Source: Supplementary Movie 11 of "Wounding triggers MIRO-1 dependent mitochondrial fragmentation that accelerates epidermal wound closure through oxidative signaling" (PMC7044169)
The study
The authors wound the skin (epidermis) of living adult C. elegans with a laser or a needle, film the mitochondria, and test which genes affect how they respond and how the wound closes.

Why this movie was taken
MIRO-1 is a GTPase of the outer mitochondrial membrane with several domains, and the authors used CRISPR-Cas9 to mutate them one by one. Four mutants are shown, as labelled: Rho domain mutation (top left), miro domain mutation (top right), EF-hand (calcium-binding) domain mutation (bottom left; the label does not say which EF-hand) and transmembrane (TM) domain deletion (bottom right). There is no wild-type panel. Mitochondria in the adult epidermis carry matrix-targeted Dendra2 (Pcol-19-mito::dendra2), shown in white on black. Confocal imaging with a laser wound; the laser type and the exact moment of wounding are not given for this movie. The printed clock runs from 00:00 to 02:08, read as min:s, about 2 s per frame. Scale bar 10 µm.

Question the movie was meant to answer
What do epidermal mitochondria look like before and after a wound in each miro-1 domain mutant, and how far from the wound does any change extend?

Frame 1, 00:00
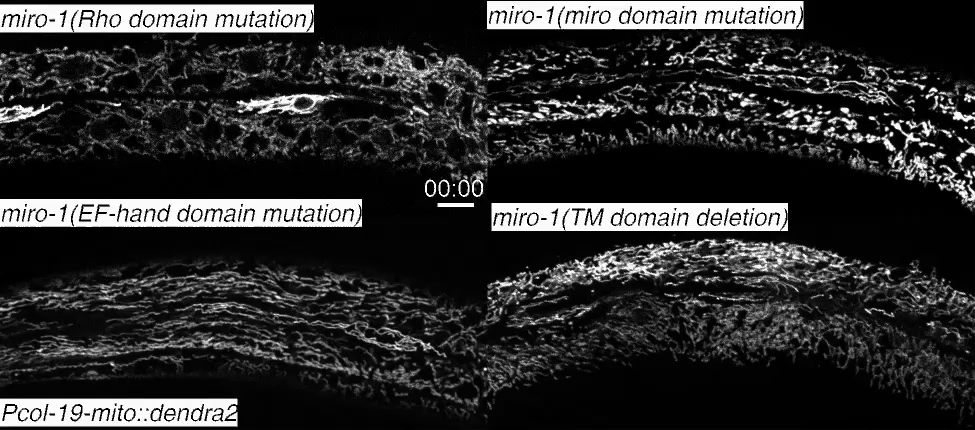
The adult C. elegans epidermis is mostly one syncytium, hyp7, a thin sheet under the cuticle whose mitochondria share a continuous cytoplasm. Fission, fusion and cytoskeletal transport shape those mitochondria. MIRO-1 sits in their outer membrane on a C-terminal TM anchor, and in other systems Miro links mitochondria to motor adaptors through its GTPase domains while its EF-hands bind calcium. Epidermal wounding is known to send a calcium wave through this syncytium, so MIRO-1 could relay damage to mitochondria. Mutating each domain asks which part matters and how far any response spreads.

No focal gap or cleared zone is evident in any animal, so this looks like the baseline. Matrix Dendra2 shows it already differs. The Rho mutant has a fine mesh around round unlabelled spaces, probably nuclei or other organelles; the brighter midline bodies are probably seam tissue. The miro-domain mutant mixes long threads with short, thick, sometimes branched mitochondria. The EF-hand mutant keeps long tubules parallel to the body axis, so this lesion does not abolish elongation. The TM deletion shows dense tubules, finer and shorter on one flank. With one animal each and no wild type, body region or focal depth could explain some differences, so each panel is best compared with itself after wounding.

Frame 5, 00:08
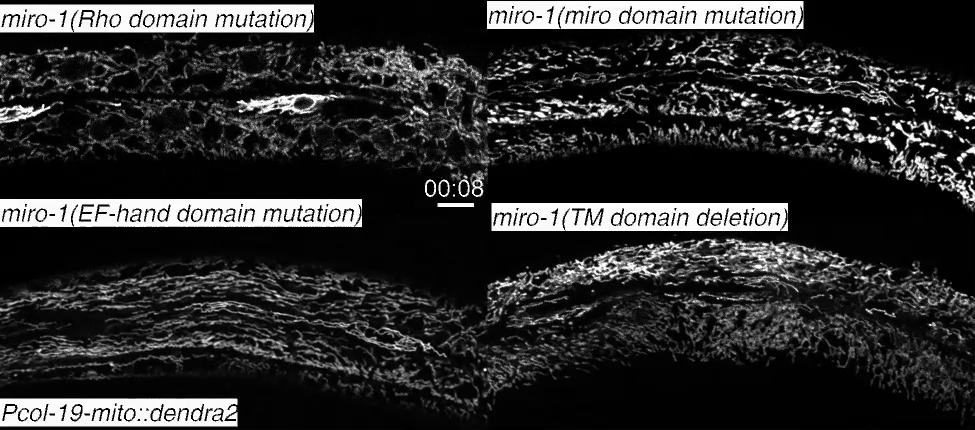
The mitochondrial networks hold steady in all four mutants over these 8 s, and no animal shows a local gap, spreading fragmentation or loss of matrix Dendra2 that would mark a wound. In the miro-domain mutant, the same long threads, blobs and branched mitochondria keep their shapes and neighbours from frame to frame. The Rho mutant's mesh and the EF-hand mutant's parallel tubules also persist. The TM-deletion tubules vary only slightly, no more than small movements of the animal or focus would explain.

The short, thick mitochondria in the miro-domain mutant are therefore a standing state and not a collapse in progress, and the scanning light is not visibly breaking up mitochondria on this timescale. Fission, fusion and transport probably continue, but too slowly or too sparsely to remodel the networks within seconds. That gives each animal a quiet baseline: an abrupt change centred on one spot would stand out as a response to injury.

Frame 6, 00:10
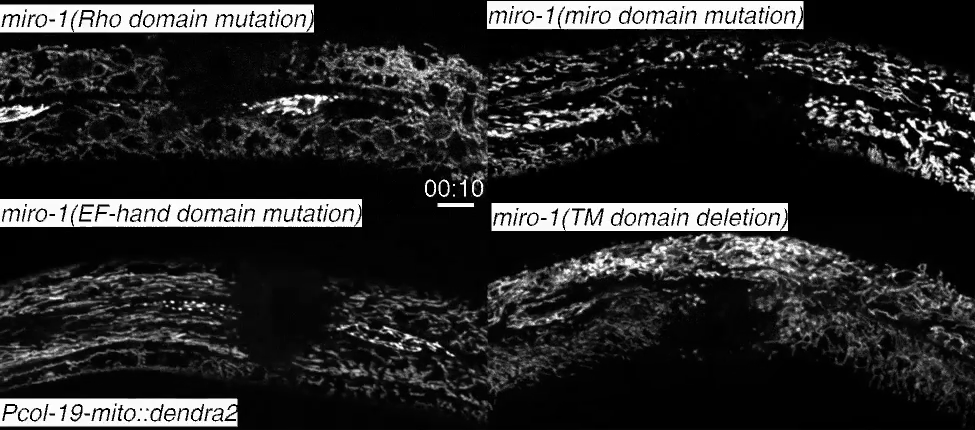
All four epidermises have just been wounded: within one 2 s step each loses matrix Dendra2 across a patch of mitochondria, roughly 25 µm long in the Rho, EF-hand and TM mutants and a little over 40 µm in the miro-domain mutant. There, intact mitochondria on the two sides also jump apart by about 7 µm, so recoil, perhaps from released tension or body pressure, enlarges that gap. Laser damage, bleaching or lost focus could also contribute, so the dark patch is not necessarily the true wound size. In the Rho mutant it lies mainly on one side of the midline.

Surviving mitochondria have also changed shape. In the miro-domain mutant, former threads become rows of dots along their old paths, and one EF-hand tubule is beaded up to about 20 µm from the gap. The farthest clear change runs along a faint midline strand in the Rho mutant, probably seam tissue, which becomes a row of dots reaching about 35 µm beyond the gap while the mesh beside it keeps its shape. Such in-place beading suggests abrupt constriction or swelling, perhaps driven by calcium or osmotic stress, rather than transport; matrix label cannot show whether the outer membrane has divided. Most other distant mitochondria persist, so the first change is local in the main sheet but not along this strand. Neither the miro-domain nor the EF-hand lesion abolishes it.

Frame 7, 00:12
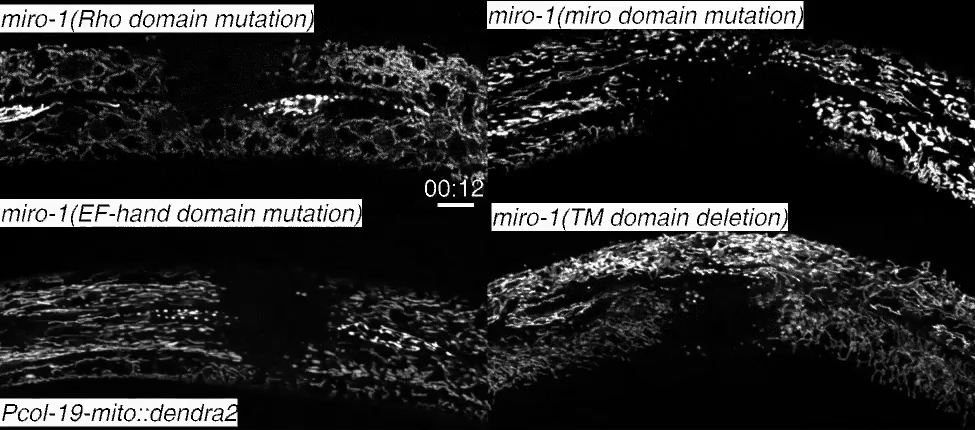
Mitochondria at the wound margins are still breaking into dots, mostly within the zone already affected. In the miro-domain mutant, branched mitochondria that still had thin arms beside the gap are now separate round spots in nearly the same places, while a looped thread farther out keeps its shape. The TM-deletion mutant now shows rows of dots along the gap edge, so deleting the membrane anchor does not prevent the change. In the Rho mutant, the bright midline body beads further, but most of the surrounding mesh persists.

The EF-hand mutant's gap has widened by roughly 4-5 µm on one side, mainly because that whole flank slides about 3 µm away from the wound and about 2 µm across the body. The intact tubules travel together, so tissue recoil or body movement explains most of the widening, with little further mitochondrial loss. Its bright branched tubules on the other side, nearly stationary, become more clearly beaded. Shape change in place, continuing after the initial hit, suggests a signal spreading from the damage, probably calcium or osmotic stress, more than direct laser destruction alone. Most distant tubules remain intact in all four animals.

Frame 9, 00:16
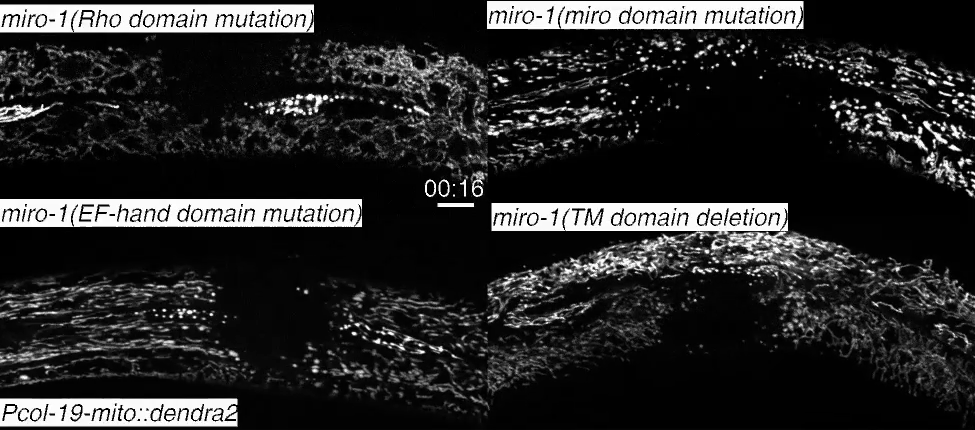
Mitochondria around the wounds keep rounding up, but the change now advances more slowly than in the first seconds after injury. In the miro-domain mutant, the flank beside the gap breaks into short pieces and dots, and nearby threads shorten. Fine threads and branched mitochondria persist farther out. In the EF-hand mutant, the bright branched tubules across the gap from the first beaded row stay beaded, so both sides respond, while long parallel tubules stop abruptly at the opposite margin and remain largely intact behind it.

In the Rho mutant, the midline mitochondria resolve into round spots while much of the adjacent mesh holds. If that midline is seam tissue, mitochondria in neighbouring compartments differ in sensitivity, or the signal reaches them unequally. TM-deletion mitochondria form clearer dots at the margins.

The miro-domain gap widens by about 4 µm mainly because intact mitochondria on one side shift together, probably through continuing tissue recoil or body movement, so this is not mainly further mitochondrial loss.

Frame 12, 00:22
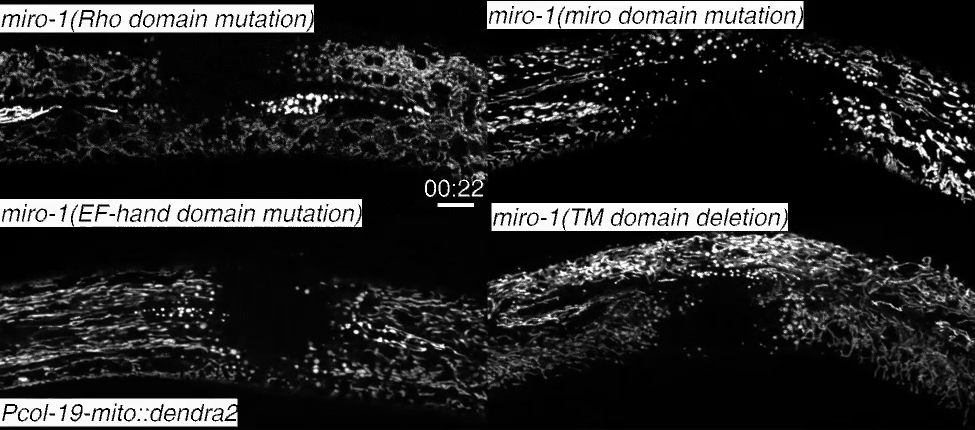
The mitochondrial response is now consolidating near the wounds rather than racing outward. In the EF-hand mutant, more tubule ends at both margins have become dots, including parallel tubules that earlier stopped abruptly while still intact; most tubules beyond about 10 µm stay continuous, although the midline row is beaded farther out. The Rho mutant's mesh resolves into separate spots in a thin rim beside the gap, and its network persists behind that rim. Dots stand out a little more clearly at the TM-deletion margins, while the miro-domain mutant's spots, short rods and fine threads largely keep their shapes and neighbours.

A fast start followed by a nearly stationary boundary fits a signal that weakens with distance, or one that must exceed a threshold to change mitochondrial shape. Calcium is a candidate, but it is not measured here. No animal's gap is clearly closing or refilling, so mitochondria are reshaping in place without visible recruitment to the wound.

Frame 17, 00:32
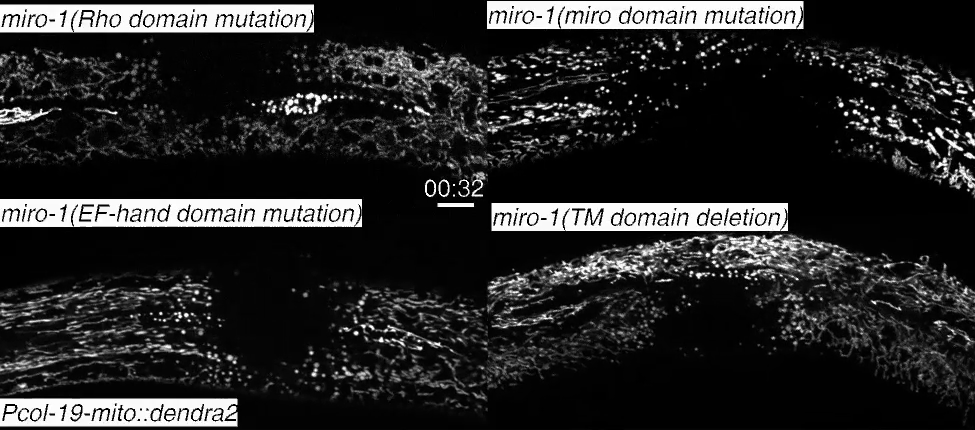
Mitochondria bordering the wounds keep rounding up slowly, while the boundary of the response barely moves. This is clearest in the EF-hand mutant, where short, irregular fragments at one margin become separate round dots over these 10 s. The neighbouring long tubules remain continuous, and the beaded midline row grows little. In the Rho mutant, spots stand out more clearly at the gap edges, but the mesh behind them holds. Changes in the miro-domain and TM-deletion mutants are subtler.

At the same time, the EF-hand mutant's bright branched tubules begin to reverse their beading. Roughly 10-20 µm from the gap, beads that formed just after the wound become less distinct and thin links join them again, while round dots closer to the gap stay separate. Some of the early response was therefore probably pearling of tubules whose matrices stayed connected, not completed fission, although refocusing of thin links could contribute. Reversible pearling follows mitochondrial calcium loading in other cells [PMC13627768]. Nearer the wound, membrane tension, swelling or continuing fission could drive the lasting rounding; matrix Dendra2 cannot separate them. The dots stay near their original places and no gap is clearly refilling, so there is no sign of directed transport toward the wound. Without wild type, a reduced response in any mutant cannot be judged.

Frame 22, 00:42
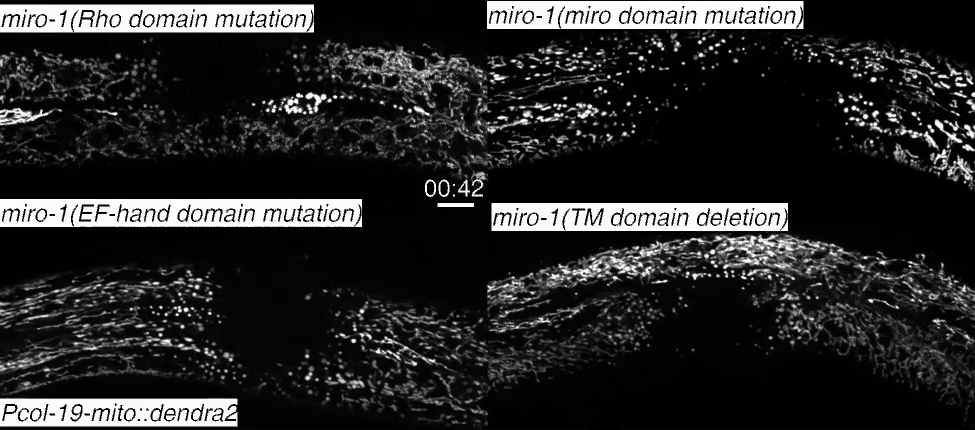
The response now goes two ways in the EF-hand mutant. Bright branched tubules 10-20 µm from its wound keep losing their beads and look nearly continuous again, while on the other side more tubules within about 15 µm of the gap round up. In the Rho, miro-domain and TM-deletion mutants the zone keeps almost the same reach as at 00:32. Some spots in the miro-domain mutant look clearer, but a slight focus shift could account for that. The same signal thus leaves some mitochondria fragmented and lets others recover, perhaps because local calcium, damage or tethering differs.

The largest movement is mechanical. In the EF-hand mutant, tissue on one side of the wound drifts slightly, then jumps almost 5 µm across the body axis between 00:38 and 00:40, a net shift of about 4 µm over the interval, while the other side moves a little the opposite way. Its long tubules, bright branched mitochondria and dots move together and keep their arrangement, so this is probably a body bend carrying the epidermis, not mitochondrial transport.

Most tubules farther behind the margin stay continuous through this bend, so the movement does not visibly fragment them. No gap is clearly refilling, and the separate marginal dots show no clear re-fusion into tubules.

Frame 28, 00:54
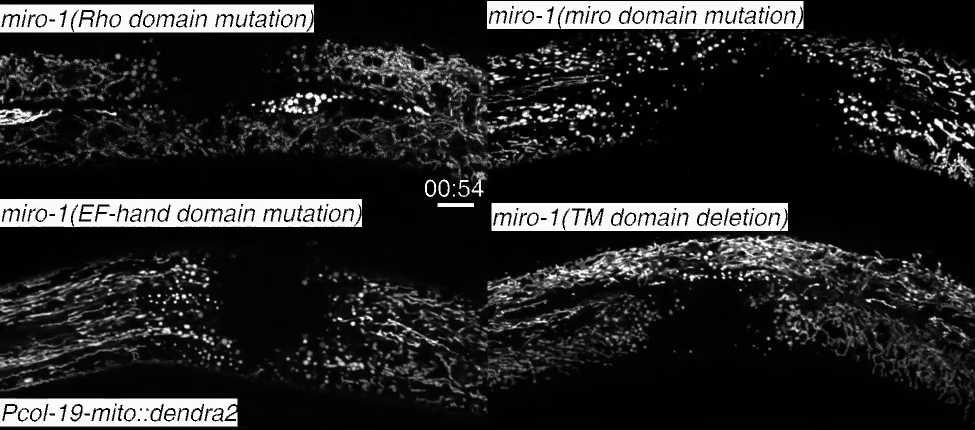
Rounding is not finished in the EF-hand mutant: on the flank with the beaded row, more tubules 8-16 µm from the gap become round dots. On the other side, the bright branched tubules hold their regained, nearly continuous form. In the Rho, miro-domain and TM-deletion mutants, marginal dots persist with little change in reach. Fine threads on one flank of the miro-domain wound fade while their bright neighbours do not; they probably leave the focal plane, although loss of those mitochondria cannot be excluded.

The EF-hand movement now looks much more like muscle-driven body bending. Mitochondria on one side of the wound swing back about 6 µm between 00:44 and 00:46, drift about 2 µm further by 00:50, then reverse by more than 4 µm by 00:52; the other flank shifts about 3 µm by 00:54. The branched mitochondria and neighbouring dots keep their arrangement throughout. Progressive wound retraction or transport along microtubules would not readily produce such reversible, collective shifts.

The branched tubules survive this repeated strain, so bending of this size does not by itself cause wound-type rounding, though it could help extend it where tubules are already stressed. No gap shows clear refilling, and marginal dots have stayed round for more than 40 s.

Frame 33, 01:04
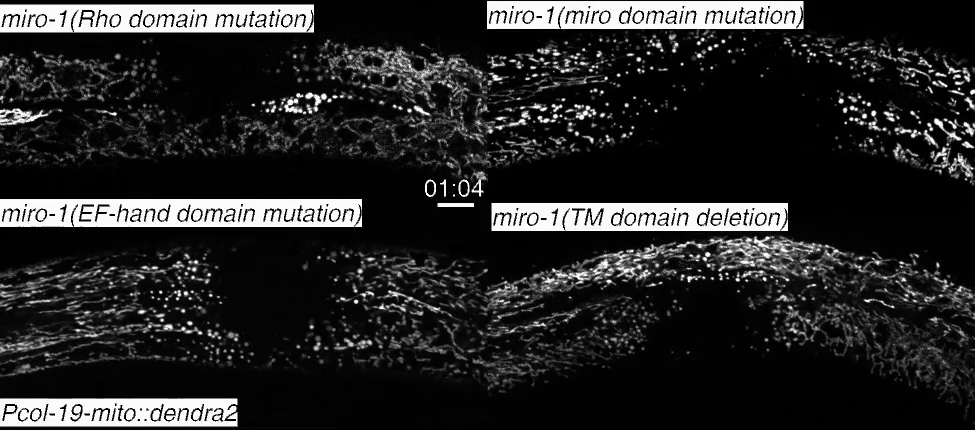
The EF-hand mutant's rounding creeps farther out: on the flank with the beaded row, a few dots now appear 24-32 µm behind the margin, where tubules were continuous at 00:54. Close to the gap its dots have stopped changing, so mitochondria near the wound finish first and those farther away follow more slowly. A weak lasting signal would fit; in this epidermis, wound-induced calcium is reported to stay high for at least an hour [PMC7855202], but it is not measured here. The Rho and TM-deletion zones hardly change, and the miro-domain threads that were fading are almost invisible.

The largest movement is another body bend in the EF-hand mutant. The epidermis on one side of its wound stays nearly still until 01:00, then swings about 8 µm across the body axis by 01:04. Its branched mitochondria, long tubules and marginal dots travel together, and the other side moves much less. The gap hardly widens as the two sides realign, so the cuticle and body-wall muscle beneath are probably still holding the wounded epidermis together.

The branched tubules survive this strain without beading again. About 55 s after injury, the dots nearest the wounds show no clear recovery of tubular shape, and no gap refills.

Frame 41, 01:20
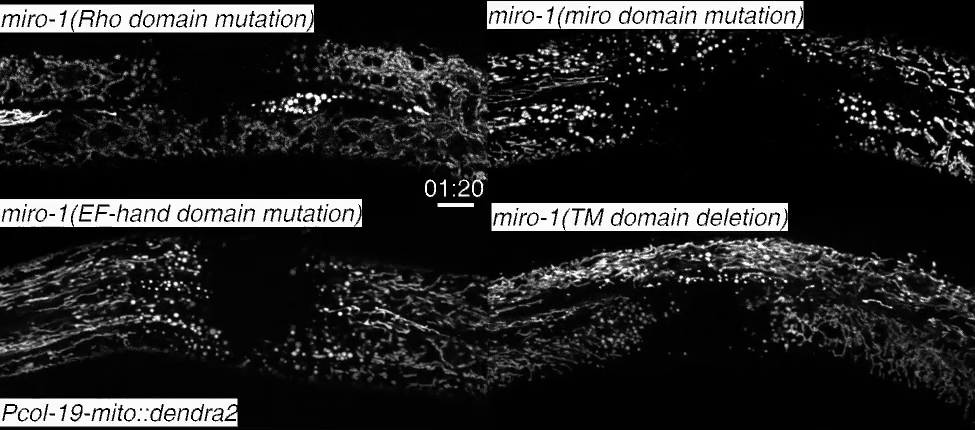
The wounded EF-hand animal is still flexing, but its mitochondria show little new response. Its long tubules, branched mitochondria and marginal dots on one side of the wound spring back about 4 µm across the body axis by 01:06, drift about 2.5 µm the other way by 01:18, then move again by 01:20. In that last step both margins also slide 2-5 µm the same way along the body, so the gap travels with the tissue and narrows by no more than about 2 µm. Active closure would instead draw the margins together and keep them there. Body-wall muscle, attached to the cuticle through the epidermis, probably drives this.

In the other three mutants, marginal dots and more distant networks mostly hold their positions and shapes, although some short rods in the miro-domain mutant look rounder about 25-30 µm from the gap. The EF-hand branched tubules remain nearly continuous. About 70 s after wounding, no gap refills and the dots nearest the wounds stay separate. Their persistence suggests a lasting change in the cytoplasm or mitochondria near the wound, or simply slow repair of mitochondrial shape.

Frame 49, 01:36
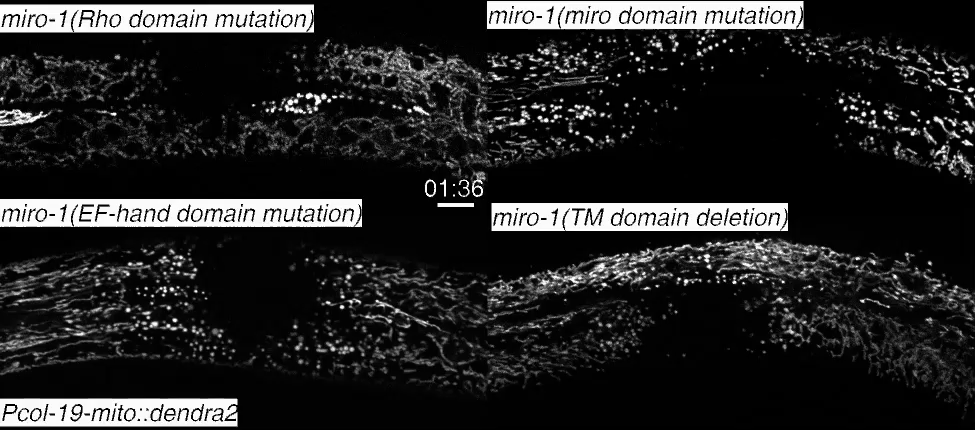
The rounded mitochondria stay locked in place near the wounds in all four mutants, now about 85 s after injury, but rounding still creeps outward in the EF-hand mutant. On its flank with the beaded row, a few more dots stand among tubules 24-32 µm from the gap, while the branched tubules on the other side remain nearly continuous. The EF-hand animal also flexes again. Epidermis on the beaded-row side swings about 2 µm across the body axis by 01:22, stays nearly still until 01:30, swings back about 3.5 µm by 01:34 and largely reverses that by 01:36. Its long tubules and rows of marginal dots ride along in the same arrangement.

The dots neither scatter nor stream into the gap, so the cytoplasm at the margin is not visibly flowing out. They are probably still held by cytoskeleton or crowded cytoplasm even after losing their tubular shape, which would also explain why beaded rows keep tracing the old tubule paths. Impaired MIRO-1 transport could contribute to this immobility, but without wild type that cannot be judged.

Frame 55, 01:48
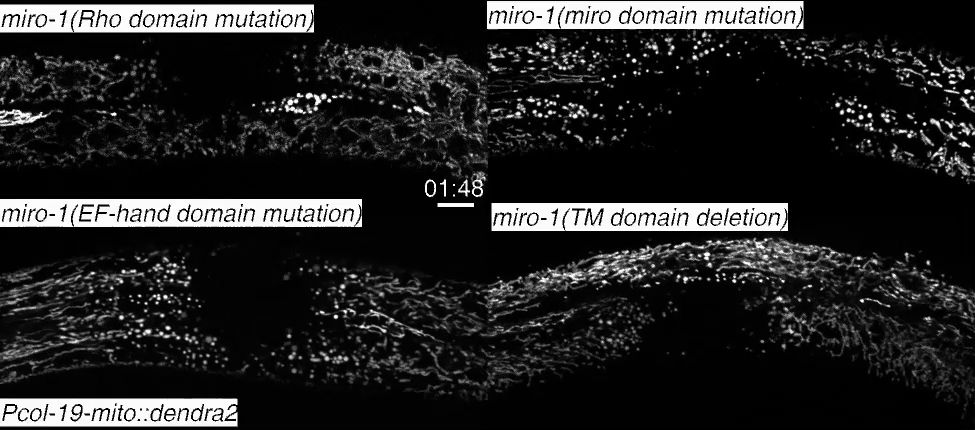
The mitochondrial response is nearly steady in the Rho and TM-deletion mutants about 100 s after wounding, while the EF-hand mutant gains a few more dots 16-32 µm from its gap. No gap refills. The EF-hand animal flexes again: epidermis on one side of its wound drifts slightly, swings back about 5 µm from 01:40 to 01:44, snaps about 6 µm the other way by 01:46, then holds, and the other flank shifts about 2 µm by 01:48. Dots and tubules keep their neighbours, so this is still passive carriage by the body.

These mitochondria also show that distance alone does not decide which ones stay round. On one side of the EF-hand wound, bright branched tubules that beaded soon after injury now look continuous to within several micrometres of the margin, while round dots lie beside them and somewhat farther away. A purely distance-limited signal is therefore too simple. Mitochondria may differ in calcium uptake, tethering, thickness or ability to recover after pearling, or the bright ones may lie at another depth or in a neighbouring cell; matrix Dendra2 cannot decide.

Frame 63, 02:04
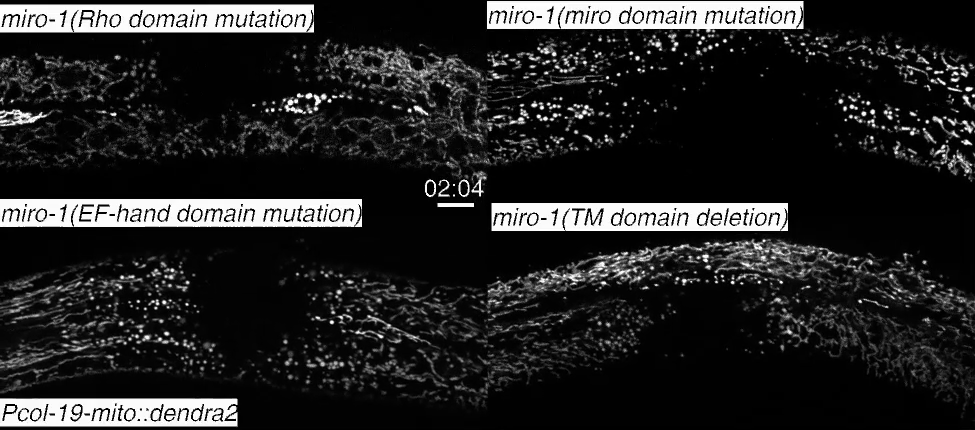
The mitochondria nearest the wounds remain rounded in all four mutants about 115 s after injury, with no clear spread in this interval and no refilling. The EF-hand animal flexes again, first on the side with the beaded midline row. That epidermis shifts about 2 µm across the body by 01:58, swings back about 3 µm by 02:00, then holds; the opposite flank shifts about 3 µm by 02:04. Each row of dots returns with the same neighbours, so it rides on the tissue and is not actively transported.

By now the reach of each response can be compared, cautiously. In the TM deletion, tubules stay continuous close to the gap along its bright flank and from about 10 µm beyond one margin, but dots reach roughly 15-20 µm beyond the other. EF-hand dots extend farther, to about 25-30 µm on one side, mixed with intact tubules. If losing the anchor detaches MIRO-1, the dots that do form probably reflect direct damage, osmotic stress or a MIRO-independent route. Without wild type or replicates, and with different baselines and wound sizes, no domain's contribution can be ranked.

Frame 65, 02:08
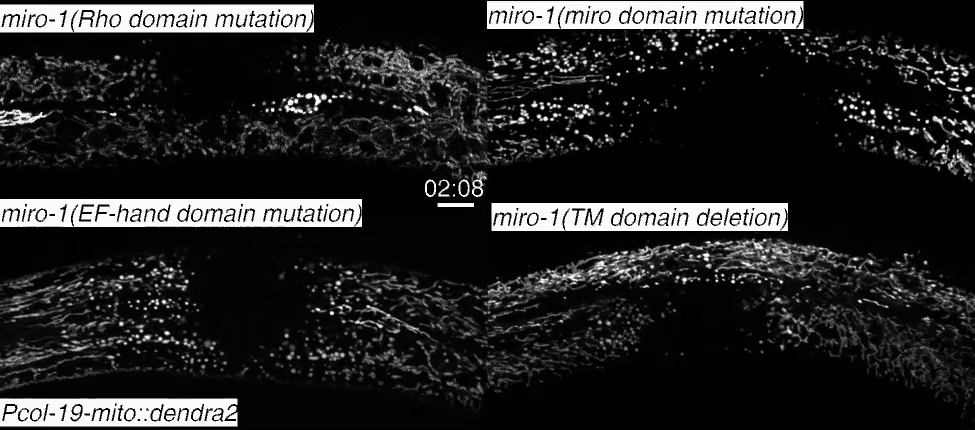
The mitochondria nearest the wounds end the movie still rounded in all four mutants, almost 2 min after injury, with no visible spread or refilling over these last 4 s. The only clear movement is one more flex of the EF-hand animal: epidermis on the side with the branched tubules slides about 2.5 µm across the body, faster in the second half, while the opposite margin stays nearly still. Tubules and neighbouring dots travel together.

Across the movie, injury triggers rounding that begins within 2 s and is mostly confined to the wound surroundings, but it is not uniform in time. The Rho mesh settles within about 30 s, EF-hand rounding creeps outward for over a minute more, and the EF-hand mutant's bright branched tubules bead early and then become nearly continuous again. None of these lesions abolishes rounding near the wound, so no single altered domain is strictly required for all of it, although direct laser damage could account for the innermost dots. Whether any lesion limits spread, for example through weakened calcium sensing or lost membrane anchoring, needs wild type, replicate animals and matched wounds, ideally with a calcium reporter.

